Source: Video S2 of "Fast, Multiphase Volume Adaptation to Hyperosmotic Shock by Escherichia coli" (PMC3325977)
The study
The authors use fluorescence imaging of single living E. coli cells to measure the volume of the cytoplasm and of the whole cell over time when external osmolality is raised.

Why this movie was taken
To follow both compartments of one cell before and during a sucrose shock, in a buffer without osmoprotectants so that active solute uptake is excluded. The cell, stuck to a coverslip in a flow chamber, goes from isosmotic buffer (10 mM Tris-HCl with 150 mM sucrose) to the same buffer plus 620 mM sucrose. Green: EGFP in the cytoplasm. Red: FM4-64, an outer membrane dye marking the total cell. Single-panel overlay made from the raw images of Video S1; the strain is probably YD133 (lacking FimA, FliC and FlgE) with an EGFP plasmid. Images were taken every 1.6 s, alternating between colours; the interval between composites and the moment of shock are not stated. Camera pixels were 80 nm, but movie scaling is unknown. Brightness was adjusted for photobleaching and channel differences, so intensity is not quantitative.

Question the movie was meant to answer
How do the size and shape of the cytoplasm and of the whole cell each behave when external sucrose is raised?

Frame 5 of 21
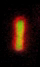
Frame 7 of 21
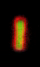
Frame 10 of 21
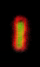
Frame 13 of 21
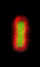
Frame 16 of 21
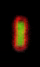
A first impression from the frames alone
The envelope overshoots inward, then re-expands while the cytoplasm stays small. Seen: the FM4-64 outline narrows by about a fifth at frame 5. By frame 21 it has regained half to three quarters of that width, while EGFP shows no clear regain of volume. Known: turgor needs a hydrated cytoplasm, and sucrose can pass the outer membrane through porins but essentially not the inner membrane. Inference: loss of turgor alone does not explain the narrowest state. The wall was probably pulled past its resting shape while the periplasm was still poor in sucrose, then released as sucrose and water entered. On that reading, the minutes-long recovery reports solute entry into the periplasm. Slow viscoelastic recovery of the wall is the main alternative.

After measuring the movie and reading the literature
Shocked bacterium narrows, then its envelope re-widens
In the one cell filmed, the outer envelope of an E. coli bacterium narrows by about a fifth within seconds of a sucrose shock and regains about four fifths of that lost width over five minutes, while the cytoplasm stays small in volume but becomes wider and shorter; the source paper already plots this and proposes slow entry of sucrose into the periplasm as the cause.

The cause cannot be tested on these files: one cell, one shock, one solute, no porin mutant, no periplasmic marker. What can be tested is whether the shape change is real, and it is, in 1 of 1 cell.

When concentrated sucrose arrives, water leaves E. coli within seconds. In the composite the FM4-64 width drops by a quarter at frame 5 and regains about half of the loss by frame 21. Since that movie's brightness was altered, I measured the raw series of the same cell, Video S1. The outer-membrane width falls 17% (22% at mid-cell) and regains 76-83%. A blurred hollow-cylinder fit gives radius 7.27, 5.75 and 6.95 pixels, and leaving blur free does not remove the recovery. The fall takes about 6 s; half of the recovery takes 80-130 s. EGFP area falls from 423 to 353 to 320, so the cytoplasm does not rehydrate.

The reader's picture needs two corrections. Recovery runs along the whole cell, not one flank. And the cytoplasm widens with the envelope, 77% of its loss at mid-cell and more elsewhere, while it shortens from 33 to 25 pixels. After the shock the side gap changes little while the polar gap grows almost fourfold. The periplasm therefore grows mainly at the poles; that the inner membrane follows the side wall is inference.

Some measurements cut the other way. Fitted blur rises at the narrowest moment, so a little defocus cannot be excluded. Background steps down, but after the narrowing. Outer length also recovers by about two thirds, more than the paper's text suggests.

The best explanation is that sucrose first pulls water across the whole envelope and then slowly enters the periplasm. The order of events fits. Overshoot past the resting shape is plausible, because the plasmolysed end state keeps 95-97% of the original width, but no pressure-free shape was measured, and slow viscoelastic recovery remains open.

The result is the source paper's own. Figure 1B plots total volume falling and recovering over a flat cytoplasmic volume, with both radii rising as lengths diverge, and the text proposes sucrose entry. Figures 2, 3, S1 and S2 show cytoplasm only. The authors' 2013 paper is titled for the solute-permeability question but could not be opened. Only the overshoot reading is left, on one cell, so interest is low.

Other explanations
1. Slow viscoelastic recovery of wall and outer membrane, about 15% as main driver. For: smooth, minutes-long recovery. Against: nothing decisive; it would also need fluid to enter the periplasm. Untested here.
2. Slow exchange of sucrose in the chamber, about 5%. Against: narrowing is over in about 6 s, and cytoplasm does not rehydrate.
3. Background, bleaching or blur artefact, under 3%. For: background steps from 27 to 12 around image 37, and fitted blur rises at the narrowest time. Against: the step comes after the narrowing; ridge spacing, the blurred-shell fit with fixed or free blur, and the separate EGFP channel all show re-widening.
4. Focus change or cell lifting, about 2%. For: the same rise in fitted blur. Against: EGFP shortens steadily while it widens, and stage position was locked.
5. Active recovery of the cytoplasm, under 2%. Against: EGFP area never regains; no osmoprotectants in the buffer.

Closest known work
PMC3325977 (source, opened): the same cell, observation and sucrose-entry proposal. Left over: only whether the narrowest envelope lies beyond its turgor-free shape.
PMC8141598 (opened by passages), nearest other paper opened: a review in which isotope studies show the periplasm growing as the cytoplasm shrinks after sucrose or NaCl shock, with polar spaces imaged by Sochacki 2011 and Pilizota and Shaevitz 2013. Same periplasm growth; no envelope width time course in the passages read.
PMC8418109 (opened by passages): length contraction on hyperosmotic shock, and more when the outer membrane is removed; length, not width recovery.
PMC11648852 (opened by passages): outer-membrane compression can balance wall tension in plasmolysis; length only.
PMC3686340 (not in the open collection; title from a reference list): 'Plasmolysis and cell shape depend on solute outer-membrane permeability during hyperosmotic shock in E. coli', by the same authors. The title matches the solute test the reader proposes. My memory that sucrose plasmolyses gradually and impermeant solutes do not is an unchecked lead.

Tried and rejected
Matching composite to raw frames by correlation failed for red, so no composite times are given. Exponential fits were poorly constrained (163 s upward, length undetermined); only half-times are quoted. In a check the script stopped with an index error at the green ridge measure, after the values used here. The last image pair of Video S1 has a background jump to 24 without change in width: not biological. One-flank re-widening rejected: top, middle and bottom all recover. EGFP bleed-through or blur as the cause of apparent narrowing: rejected by the shell fit, though blur does rise. My earlier wording that the cytoplasm regains its original width was too simple and is narrowed. Ten searches found no other open paper with this time course.

